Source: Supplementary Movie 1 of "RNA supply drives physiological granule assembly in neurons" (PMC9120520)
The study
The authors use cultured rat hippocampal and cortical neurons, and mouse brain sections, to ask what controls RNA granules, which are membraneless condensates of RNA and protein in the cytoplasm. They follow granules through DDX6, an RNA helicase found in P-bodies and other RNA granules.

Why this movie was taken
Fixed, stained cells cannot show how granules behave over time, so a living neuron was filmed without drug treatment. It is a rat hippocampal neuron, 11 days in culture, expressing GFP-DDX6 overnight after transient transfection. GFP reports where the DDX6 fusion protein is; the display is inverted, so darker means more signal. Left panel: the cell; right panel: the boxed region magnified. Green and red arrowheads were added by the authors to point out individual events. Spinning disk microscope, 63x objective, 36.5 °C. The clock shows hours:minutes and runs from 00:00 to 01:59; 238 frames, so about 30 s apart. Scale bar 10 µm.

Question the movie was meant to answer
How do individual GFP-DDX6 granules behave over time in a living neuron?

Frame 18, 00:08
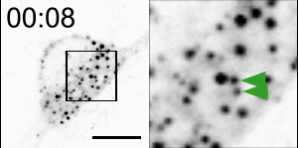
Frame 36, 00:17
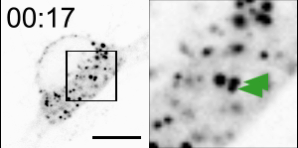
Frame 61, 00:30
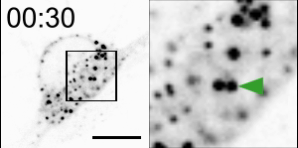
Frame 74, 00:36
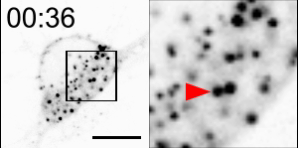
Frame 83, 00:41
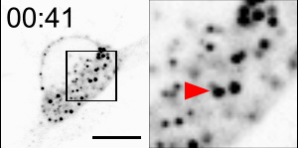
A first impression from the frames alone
The same granule fuses with one neighbour but not with the other one it touches. Seen: the two marked granules touch from about 00:11-00:12, stay two-lobed to 00:20 and are one round body by 00:22-00:23. In the same period and place, that body presses repeatedly against the large neighbour (touching at 00:30, closest near 00:32, touching again at 00:36) and is separate by 00:41. Established: liquid-like bodies of matching composition normally coalesce once their surfaces join. Inference: because one granule gives both outcomes, a general viscosity or imaging limit explains it poorly. The partners may differ in composition, age or surface layer, or the large neighbour may lie at a slightly different depth. The long contact followed by quick rounding also suggests that joining surfaces, not flow, is the slow step.

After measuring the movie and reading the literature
Neuron granule merges with one neighbour, not another
In one living neuron two small RNA granules lay side by side for about ten minutes and became one round body, which then came close to a larger neighbour, looked joined to it for two to three minutes and moved apart; one pair of each kind cannot show that the granule chose between them.

What cannot be tested comes first: this file has one colour and probably one plane, so depth, composition and exchange between touching granules are out of reach, and the movie offers one merging pair and one non-merging partner in one cell.

The first reader described the images correctly. Two small DDX6 granules lie together from about 00:10, stay two-lobed to 00:20 (centres 0.5-0.7 µm apart) and form one round body at 00:21 (aspect 1.61 to 1.10 in two frames). About 90% of the signal is kept and the body is round in 45 of 45 later frames, good though not final evidence of merging. It then nears the large neighbour, closest at frame 65 (0.76 µm), and is clearly apart by frame 83 (1.16 µm).

The inference of different partners treats the meetings as matched. By total frames and by distance relative to size they are not: in-between signal of at least 0.8 in 18 of 22 frames for the merging pair versus 12 of 53 for the other, longest runs 17 and 5. But at 0.9 the longest runs are 4 and 5, so the contrast depends on the cut-off. Contact time alone also fails: another doublet persists about 25 minutes, twice looks nearly single and reopens. That leaves chance, depth and a real reluctance to fuse all open.

Depth matters because Methods mention z-stacks only for NMDA, and simulated bodies overlapping in depth without touching show no dip. The merged body later leaves focus while the neighbour stays sharp, but a depth difference during the contact itself is not shown. The absence of a dip at frames 65-67 exceeds side-by-side simulations with a gap, so brief contact is plausible.

Separating after close approach is not unique: 14 other encounters among 41 bright ones were later measured more than 1 µm apart, with 26 unscored. No merging rate follows. Nor does it follow that surface joining is the slow step, since true contact of the merging pair may have begun just before it rounded.

Movies 2 and 3 cannot test this. The source paper reports fusing and splitting and shows this fusion in Supplementary Fig. 1h, with the unfused neighbours in the same panels, and draws no conclusion on frequencies. The nearest paper, on Drosophila P bodies, already describes slow, arrested coalescence; docking with stress granules and surface barriers are also known. I put no selective barrier at about 60%, docking without fusion at about 22%. Fast 3D two-colour imaging of many pairs would decide.

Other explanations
1) N and P truly docked but did not fuse because of composition, age or surface: about 22%. For: likely brief contact at frames 65-67; step correlation 0.43 in frames 63-87 v near-pair median 0.17 (IQR 0.10-0.33, n=31 pairs); the 25-min doublet suggests that lasting contact without merging occurs. Against: 0.13 in frames 43-63; one pair; no second marker.
2) The A+B 'fusion' is apparent, a doublet turned end-on or B hidden under A: about 12%. For: another doublet looks nearly single at frames 164-166 and 176-178 (aspect 1.24-1.31) and reopens by 180-186 (up to 2.34). Against: P is round in 45 of 45 frames (43-87) with about 90% of the signal.
3) Bulk viscosity as a general limit: about 6%. For: the 25-min doublet. Against: A+B rounded within about 1 min.
The 'surface joining is the slow step' claim is untested: true contact of A and B may have begun just before frame 43.
4) Frame repeats or shared drift: not the cause; no repeats, and pair distances are insensitive to shared drift (inference).

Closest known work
Nearest: PMC8555633 (Drosophila P bodies, Me31B = DDX6 homologue; opened at passages). Same: DDX6-family granules, viscous and arrested, slow coalescence, fission and rounding; purified droplets fuse less with age. Differs: oocytes; no case in the passages of one body fusing with one partner and not another. Left as new: only the timing of one fused and one unfused approach by one granule in one rat neuron.
PMC8758715 (commentary on Folkmann 2021, opened): surface clusters keep P granules from coalescing. Different organism; not tested here.
PMC10978804 (DDX6, opened at passages): P-bodies dock on stress granules without merging, two granule types under stress; here both partners are GFP-DDX6-positive.
PMC10088059 (opened at passages): live P-body fission and fusion in human cells, about ER contact.
PMC8514506 (abstract only): viscoelastic relaxation governs droplet fusion.
PMC9120520 (source, opened at passages).

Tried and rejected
Repeated frames: none. Loss of one partner from focus as the cause of 'fusion': disfavoured, 90% of signal kept and P round in 45 of 45 frames. Co-motion as proof of tethering: 0.43 then 0.13 by period, indecisive. Opposite brightness as proof of depth difference at contact: -0.74 over frames 43-95 but -0.21 in 56-82, so not shown at contact. Contact time as the sole predictor: opposed by the 25-min doublet and by like unbroken runs at 0.9 and above. Encounter census: 14 other separations among 41 bright encounters, 26 unscored, no rate; it uses a detector that gave 0.93 µm as the N-P minimum against 0.76 by fitting, so it is coarse. Simulation: does not settle contact. Power spectrum: no clear native-pixel cutoff. My earlier statement that not merging is the usual outcome in this cell is withdrawn: it was not scored.

